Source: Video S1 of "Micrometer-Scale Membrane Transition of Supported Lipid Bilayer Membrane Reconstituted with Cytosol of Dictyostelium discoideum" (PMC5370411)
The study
The authors make a single supported lipid bilayer on clean cover glass by letting small vesicles rupture on it, add cytosol extracted from the amoeba Dictyostelium discoideum, and follow the membrane by microscopy. They compare membranes of phosphatidylcholine (POPC) alone with membranes that also contain phosphatidylinositides.

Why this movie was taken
It is the basic POPC-only case, in a chamber with a bottom-open dish. There are no cells in view, only a flat membrane seen face-on. Cytosol from AX4 cells co-expressing PH-crac-RFP and PTEN-GFP is injected at about 24–30 s. The membrane is stained with TexasRed-DHPE, a fluorescent lipid, so grey level mainly reports labelled membrane; RFP from the cytosol may add to it. The authors think bright spots on such membranes are vesicle residues or local multilayers. The main text describes confocal red fluorescence; the supplement says phase contrast, but the frames look like fluorescence. Single panel, one frame every 6 s, clock 0 to 1200 s, field 75.5 × 75.5 µm.

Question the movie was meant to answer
Does the membrane's appearance change after cytosol is added, and if so how, when and where?

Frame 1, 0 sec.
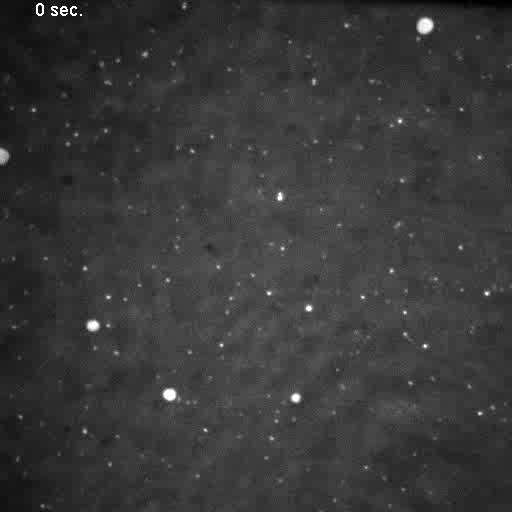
The system is a cell-free stand-in for the inner face of a plasma membrane: a single POPC bilayer, two leaflets about 4–5 nm thick in total, resting on glass over a nanometre-thin film of water. POPC is fluid at room temperature, so in intact bilayers of this kind the lipids, including TexasRed-DHPE, diffuse sideways within each leaflet and even out the dye.

The cytosol to be added should bring soluble proteins from Dictyostelium, such as actin and its regulators, lipid-binding proteins and lipid-modifying enzymes, plus PH-crac-RFP and PTEN-GFP. PH-crac normally binds PIP3 and PTEN binds and dephosphorylates phosphoinositides. POPC offers neither protein its usual lipid, so this case asks what cytosol does to a plain membrane. In earlier related work no F-actin formed on POPC membranes under such cytosol (PMC4429478), so actin is not the first suspect for any change.

No cytosol has been injected yet, and the bilayer appears continuous: the dye gives a nearly uniform sheet, without clear edges or large holes, and its gradual dimming toward the margins is probably uneven illumination. More than two hundred small puncta and a few round bodies about 1–2 µm across hold extra lipid, probably unruptured vesicles or local multilayers. A few faint dark specks could be small defects or just dust in the optics. One frame cannot show whether the lipids are moving; it serves as the baseline.

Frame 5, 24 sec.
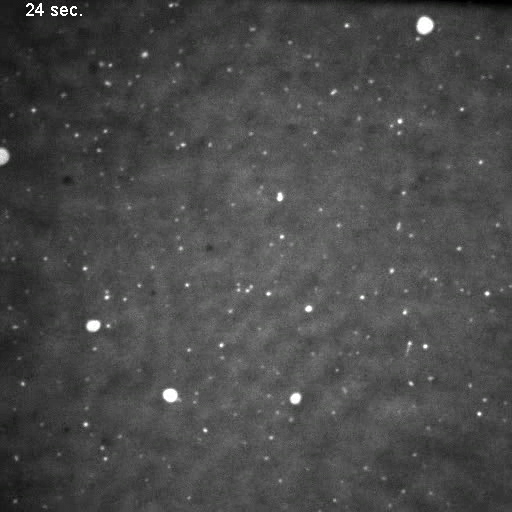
The membrane is still intact and shows no response to cytosol, as expected when injection is only just due. The bilayer remains a continuous sheet without new gaps or folds. It and the round bodies brighten together between 6 and 18 s, so this is more likely a focus, exposure or display change than added lipid or arriving RFP.

The extra lipid behaves in two ways. The large bodies and about 60% of the puncta stay put over 24 s, so they are probably stuck to the bilayer or glass. Other puncta shift by a micron or two, and one short, thread-like structure changes its position and orientation. These are probably small vesicles or tubules loosely tethered to the bilayer and jostled by thermal motion, since free vesicles would wander much farther in 24 s.

The dark specks keep their places. Pinned defects that fluid lipid does not fill would do this, but so would dust in the optics, so they cannot yet be counted as membrane structure. The mobility of the puncta precedes any visible cytosol effect and belongs to the baseline.

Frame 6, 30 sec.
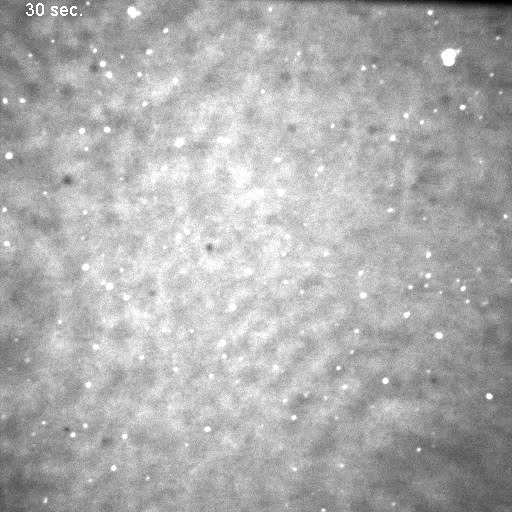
The cytosol has probably just arrived, and its first visible effect looks mechanical: injection flow strips most attached lipid while the bilayer itself survives. Within 6 s the large bodies are gone from their places, and one near the upper margin has either moved about 6 µm or been replaced by another. Puncta fall from about 280 to about 110, and only about one in seven of the old ones is still there. Those survivors are offset together by about 0.3 µm, as if the chamber was jolted. The large bodies and most puncta that looked stuck at 24 s were therefore only weakly held.

The sheet becomes roughly twice as bright everywhere, including the dim margins, and its cloudy mottling is the same pattern that was faintly present before. The same mottling appears in a companion movie of another chamber, so it belongs mainly to the optics. An exposure or display change explains most of this better than dyed lipid or RFP, although some haze from arriving cytosol may add to it. It does not show protein binding to POPC.

No new hole or tear is evident. The dark specks do not take part in the joint 0.3 µm offset, which points to dust in the optics rather than defects in the membrane.

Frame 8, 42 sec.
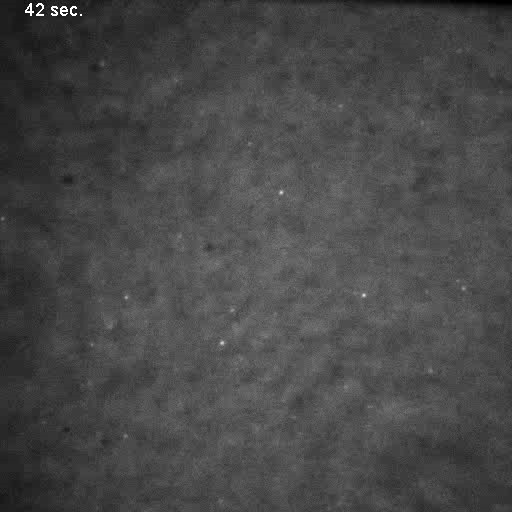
Within about 12 s of the cytosol's probable arrival, the bilayer has lost most of its attached extra lipid. The last large bodies disappear by 36 s, before the dimming, so that loss is real. Flow probably carries them off, though cytosolic proteins could help detach or disperse them. By 42 s only about 40 puncta stand out, against about 280 at 24 s when the sheet was equally bright, so dimming alone cannot explain their absence, though slight defocus could hide some. Many of those that remain sit where puncta sat at 30 s, which suggests firmly anchored vesicles or multilayers.

The sheet drops to half its brightness between 36 and 42 s, across the whole field and its dim margins alike, with no spreading edge or hole. It returns almost exactly to its level before injection. That points to exposure or display scaling rather than lipid removal, quenching or bleaching, so nothing here indicates that the membrane itself thinned.

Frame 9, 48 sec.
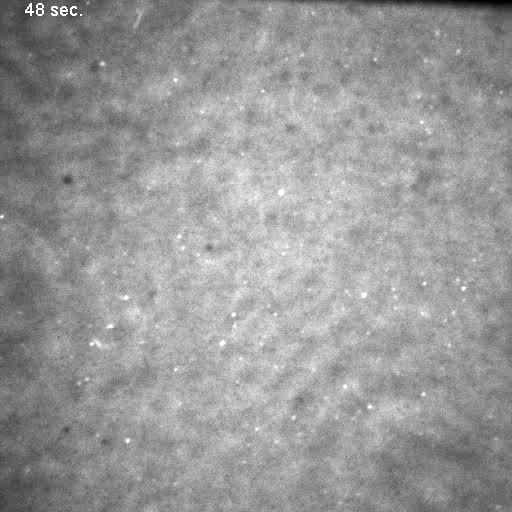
The bilayer is still there and essentially whole: the sheet regains its brightness across the whole field within 6 s, with no advancing front or healing edge. Lipid could hardly leave and return so evenly and so fast, so the dimming at 42 s was a brief change in exposure, illumination or display scaling, and the membrane itself did not change.

The stripping of attached lipid is confirmed. About 80 puncta stand out now, against about 280 before injection, and the micron-sized round bodies remain absent, probably carried off by flow. More than half of the puncta seen at 42 s hold their positions exactly, while others shift by up to about a micron, and a thread-like structure shows near the upper margin. This fits a mix of firmly anchored and loosely tethered vesicles or tubules. Hardly any of the puncta occupy sites that held one before injection, so most of what now sits on the bilayer is newly attached or moved.

The dark specks neither move nor widen, and nothing yet indicates that cytosol is opening the POPC membrane.

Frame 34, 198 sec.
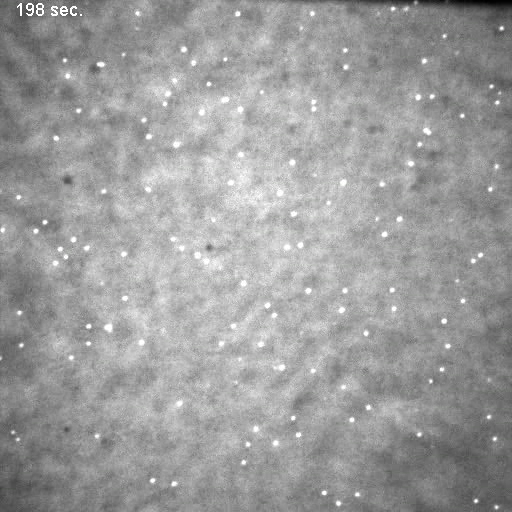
The bilayer now shows its first sustained change after cytosol: dyed material collects at many fixed points while the sheet stays continuous. Puncta rise from about 80 at 48 s to about 140 by 60 s, including areas left nearly bare, and then hardly change in number. About seven in ten of those at 72 s are still at the same spots at 198 s, and they brighten there by about half, so that more than a hundred compact spots stand out. They are not the puncta present before injection, almost none of which occupied these sites. Fixed sites that strengthen suggest local build-up rather than a passing shower of vesicles. The bilayer may be gathering lipid into buds or multilayers, or cytosolic proteins may be gluing vesicles down; RFP-containing aggregates or a slow focus drift could also contribute.

Thread-like structures several microns long appear in different places, clearest between 72 and 174 s, but none is clear at 198 s. They are probably flexible lipid tubules that move, detach or collapse; whether any feeds a spot is unknown.

The sheet shows no matching loss of brightness and no dark gaps, so cytosol has not visibly opened the POPC membrane.

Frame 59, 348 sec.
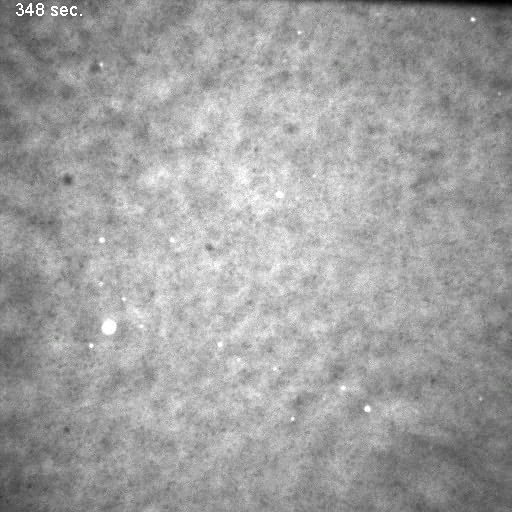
The bilayer now loses most of the spots it had gathered, so the build-up was a passing phase. The spots stay bright until about 222 s, then fade in place together, and most are gone by 264 s; only 10–20 clear ones remain at 348 s. The persistent sharp spots argue against simple focus loss. Fading at fixed sites fits lipid draining back into the sheet, though cytosolic proteins could instead dissolve or detach it.

As this fading begins, two sites go the other way. Both jump from about 1 µm or less to about 2 µm across between 222 and 234 s, the larger part of it within one 6 s interval. Such a step suggests sudden vesicle inflation, fusion or capture of a passing vesicle rather than the slow gathering seen before. One stays round and about 2 µm wide to 348 s. The other becomes lobed from 252 s, has pinched into two bodies by 288 s, and the freed body sits about 3 µm away by 294 s. The membrane therefore sheds lipid there as a separate body, although no transfer between spots is visible.

The sheet stays continuous. Its slightly grainier texture at 348 s could be tiny early defects or uneven protein binding, but the change is still small.

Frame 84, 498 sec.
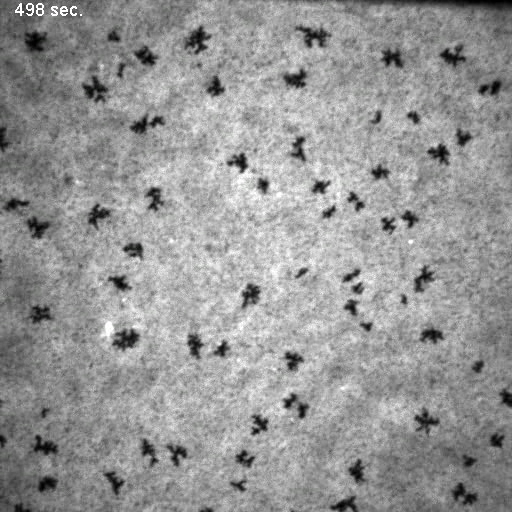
The POPC bilayer now breaks its continuity, after a lag of nearly 7 minutes from injection. About 10 dye-poor patches are visible at 432 s, nearly 60 by 450 s and just over 70 by 468 s, spread over the field. Each branches outward, and a typical patch spans about 2.6 µm at 474 s and 3.1 µm at 498 s. Hardly any open after 468 s, but the existing ones keep growing: their total area rises about 40% between 474 and 498 s, to nearly 4% of the membrane, at a falling rate.

The patches are probably holes. Lipid could be removed by cytosolic phospholipases or extracted by proteins, but ordered or protein-rich domains that exclude TexasRed-DHPE could also look dark. In a fluid bilayer, line tension should round a free hole, so branching suggests edges pinned by protein or glass, or removal concentrated at the tips; modelling of supported double bilayers likewise links branching ruptures to pinning sites (PMC5102442). The slowing hints that something limiting is running out, or that edges become stabilized.

The old dark specks do not seed these patches and stay unchanged. The sheet's grain strengthens before the patches open, but the sites that open look no different from their surroundings until about 426 s, so any precursors are too small to see. The large lipid body shrinks from 2.0 to about 1.3 µm before the opening, perhaps feeding the sheet.

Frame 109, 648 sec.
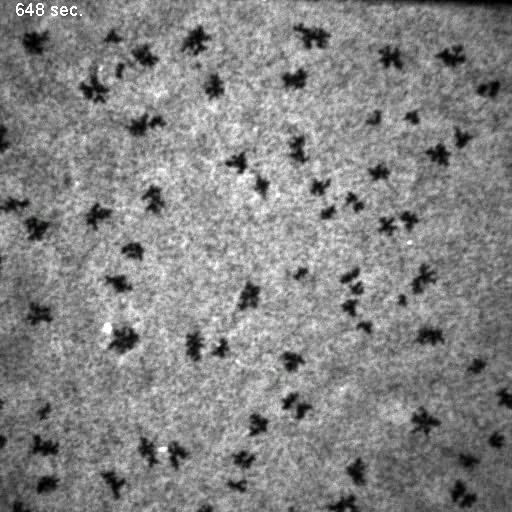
The bilayer keeps opening for about another minute and then slows almost to a stop. Every patch keeps its place and branched form, and hardly any new ones appear, but existing arms thicken and lengthen: total dye-poor area grows by half, from nearly 4% to nearly 6% of the membrane, most of it before about 560 s. If these are holes in fluid POPC, line tension should have smoothed their edges or closed them by now. Their persistence strengthens the case for pinned edges, held by adsorbed protein or the glass, or for a protein-rich domain rather than a bare hole. The decaying growth fits a used-up lipid-removing activity, or relief of whatever stress opened the sheet.

The patches also darken, to about a fifth of the sheet's brightness. A loss well beyond half suggests that both leaflets lose dye, unlike the branched, upper-leaflet-only ruptures some peptides cause (PMC8219408), unless display scaling deepens them.

The sheet's fine grain nearly doubles in relative contrast, and most of it recurs in place from frame to frame, so this is real unevenness developing, probably adsorbed protein or patchy lipid, not noise.

A lipid-rich body about 1–2 µm across sits on the sheet from 522 to 630 s, then leaves; a smaller one appears about 6 µm away at 648 s. These are probably loosely bound vesicles or aggregates, and no patch visibly responds.

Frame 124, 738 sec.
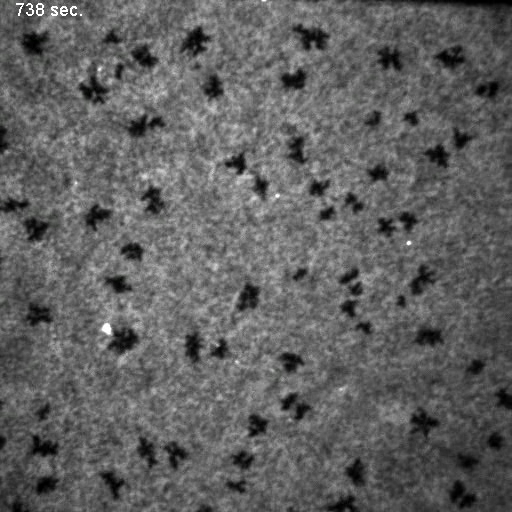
The bilayer is now essentially arrested: the dye-poor patches keep their positions, arms and notches for another 90 s, and their total area rises by only about 1%, with no clear new opening, merging or resealing. Even the narrow membrane strips between close neighbours survive. Whatever drove the opening has therefore stopped or reached a balance, and the ragged edges are probably held by adsorbed protein or the glass; a stable protein-rich domain would look the same.

The sheet dims gradually across the field, mostly after about 700 s, without a front or wider patches, and the patches dim with it. Equal dimming of sheet and patches points to illumination, exposure or display scaling more than to lipid loss, though bleaching could add to it. The grain keeps its pattern and its relative contrast, about 9% of the sheet's brightness, as the sheet dims. Its earlier strengthening was therefore a real change in how evenly dye is spread.

The small body seen at 648 s is gone by 654 s, and a new punctum appears elsewhere by 738 s, so loosely bound vesicles or aggregates probably still come and go. The large lipid body beside one patch stays, with no visible sign of feeding lipid into it.

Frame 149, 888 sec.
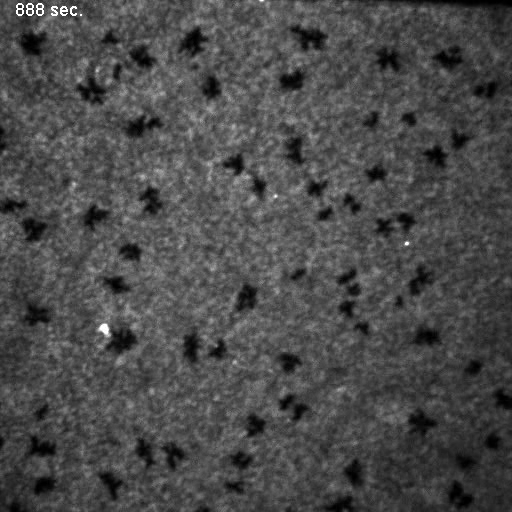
The bilayer stays arrested for another 150 s: the dye-poor patches keep their arms, notches and narrow dividing strips, with no clear opening, merging or closing. The ragged edges have now outlasted the growth phase by more than 5 minutes, so the force or activity that opened them is probably spent or balanced. Adsorbed protein or the glass probably pins the rims, though a protein-rich domain that excludes the dye remains possible.

The whole field drifts sideways by about 0.3 µm, and the fine grain drifts with the patches. It therefore belongs to the sheet, to protein bound on it or to the glass, not to the optics. Its pattern is unchanged over these minutes, although freely diffusing lipid would even out dye over a micron within seconds.

The sheet ends dimmer, but it brightens and darkens several times across the whole field on the way. Lipid could hardly leave and return so evenly, so changes in focus, illumination or display scaling probably explain much of this. Bleaching or slow dye loss could still add to it.

The large lipid body changes outline slightly but stays beside its patch, and the clearest puncta hold their sites, so the remaining extra lipid appears well anchored. Little visible exchange of material continues.

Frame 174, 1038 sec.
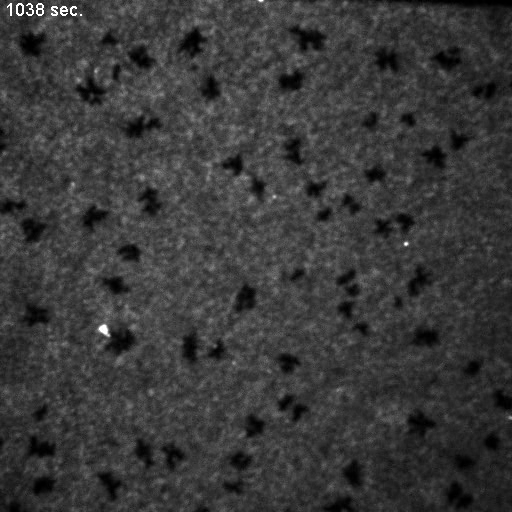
The POPC bilayer stays arrested for another 150 s, and its dye-poor patches neither spread nor heal. They keep their arms, notches and narrow dividing strips, now about 8 minutes after growth largely ended. Freely fluid edges would be expected to round up, so the rims are probably held by adsorbed protein or the glass, although a stable domain that excludes the dye would look the same.

The sheet brightens briefly around 912 s and is dimmer by 990 s, everywhere at once and with no patch widening; illumination, focus or display scaling explains this more easily than lipid loss, with bleaching possibly adding to it. The grain, including a brighter streak beside one patch, recurs in place throughout and keeps the same relative contrast however bright the sheet is. This is fixed unevenness in the membrane, in adsorbed protein or in lipid held against the glass.

The large lipid body becomes more pointed toward its neighbouring patch by 1038 s but stays anchored. That patch does not shrink, so nothing indicates that lipid is refilling it.

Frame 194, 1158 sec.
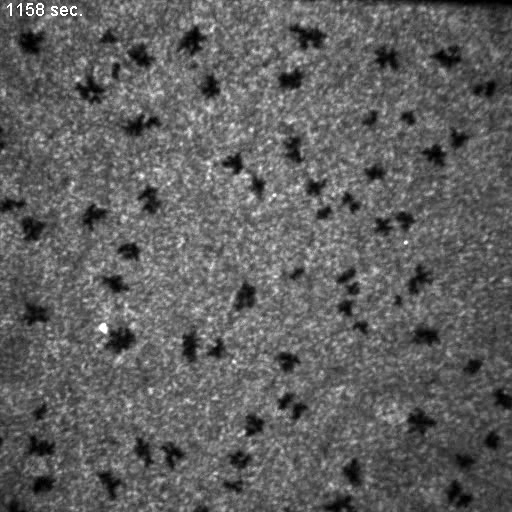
The POPC bilayer remains arrested for another two minutes: its dye-poor patches keep their arms, notches and dividing strips, neither resealing nor spreading, about 10 minutes after growth largely ended. Rims pinned by adsorbed protein or the glass still explain this best, with a stable domain that excludes dye as the alternative.

The sheet brightens by about half across the whole field, mostly between 1110 and 1140 s, and the patches brighten along with it in nearly the same proportion. Material gathering on the sheet would have widened the contrast, and a fluorescent fluid above would have narrowed it. Stronger illumination, exposure or display scaling is therefore likeliest, and there is no front or local source. The grain grows only slightly sharper and keeps its pattern, so a small focus gain may add to it. No new binding of RFP or labelled lipid needs to be invoked.

Single puncta appear briefly at 1056 and 1116 s, probably passing vesicles or aggregates. The large lipid body loses its point and becomes more compact, yet the neighbouring patch is unchanged.

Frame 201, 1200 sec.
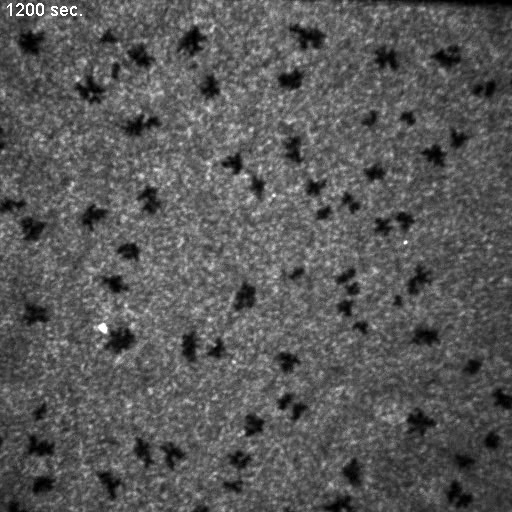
The POPC bilayer ends the recording still arrested: over these 42 s every dye-poor patch keeps its arms, notches and dividing strips, nearly 11 minutes after growth largely ended.

The sheet's fine grain also holds still, with the same bright flecks, somewhat under a micron across, returning frame after frame despite slight changes in overall brightness. Much of the same pattern has been recognizable for 9 minutes and has drifted with the patches, so it belongs to the membrane, to bound protein or to the glass beneath, not to the optics. Lipid in fluid supported bilayers usually diffuses at 1–5 µm² per second (PMC4704007), which should erase such unevenness within seconds. The grain therefore reflects something immobile, such as adsorbed protein or trapped lipid. Protein-crowded lipid that has lost mobility would also explain the unrounded patch edges; bleaching a spot and watching for recovery would test this.

One punctum appears beside a patch at 1170 s and is gone by the next frame, probably a passing vesicle or aggregate.

Plain POPC thus changes after cytosol addition: spots gather and fade, then patches open after several minutes and persist, while a fixed grain develops. Without a buffer-only control here, cytosol remains the likely, not proven, cause.

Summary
A fluid POPC bilayer on glass stands in for the inner face of a plasma membrane and meets *Dictyostelium* cytosol at about 24–30 s. At 0 s it is continuous, with attached puncta and round bodies that are probably vesicles or multilayers. By 36 s the large bodies and most puncta are gone, probably stripped by injection flow, while the sheet survives. By 60 s dyed material has gathered at new fixed points, and more than a hundred spots strengthen until about 222 s. They mostly vanish by 264 s, perhaps as lipid drains back into the sheet, while two sites abruptly swell to about 2 µm and one of them sheds a separate body. Between about 426 and 460 s, some 70 dye-poor patches open across the field and branch. They cover nearly 4% of the membrane by 498 s and nearly 6% by 648 s, then stop; patches keep their outlines to 1200 s. They are probably holes whose edges adsorbed protein or the glass pins against line tension, although protein-rich domains that exclude TexasRed-DHPE remain possible. Alongside, from about 350 s, the sheet develops a fine grain that becomes fixed in place.

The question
Yes, the membrane's appearance changes after cytosol. It first loses attached lipid (24–42 s), then gathers and loses bright spots (48–264 s), and finally opens scattered, branched dye-poor patches (from about 430 s) that grow until about 560–650 s and persist to 1200 s. The patches arise at many separate sites, without a clear front crossing the field. Frames at 0 and 48 s show the sheet before they open; 498 s shows them growing; 888 and 1200 s show them stable. The movie answers what, when and where clearly, but answers only partly whether cytosol is the cause, because it includes no buffer-only control. In the companion movie, the same kind of cytosol on POPC over a flat slide without the bottom-open dish makes tubules and no patches within 1800 s, so cytosol is not sufficient by itself and the chamber or membrane preparation matters. Earlier work with related cytosol also reported a POPC membrane that stayed unaltered (PMC4429478). The movie cannot show whether the patches are bare glass. Field-wide brightness changes scale sheet and patches alike and are not evidence about the membrane.

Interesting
1. The bilayer gathers and loses bright spots more than two minutes before patches open, and a large lipid body also shrinks just before. Spots may store spare lipid, whose exhaustion leaves the sheet under tension. The sequence is clear; the causal link is a guess. Varying excess lipid, or adding vesicles at 300 s, should shift the opening time if it holds.

2. Most patches open within about 30 s after a long lag, branch, then grow ever more slowly for two to three minutes and stop. Their sites look ordinary until seconds before they open. This could mean a threshold in protein binding or lipid hydrolysis, followed by exhaustion or edge pinning. The timing is well supported, the mechanism is not. Cytosol dilution, heat treatment, phospholipase inhibitors and a buffer-only injection would separate these, and atomic force microscopy would show whether the patches are holes through both leaflets.

3. The sheet gains a fine grain from about 350 s that triples in relative contrast by about 800 s, much of it recognizable in place from about 500 s to the end. It drifts with the patches, so it is membrane, bound protein or glass rather than optics. Adsorbed protein may have immobilized lipid, which would also explain why patch edges never round. Grain also strengthens late in the patch-free companion movie, so it does not by itself cause opening. Photobleaching recovery before and after cytosol would test immobilization.

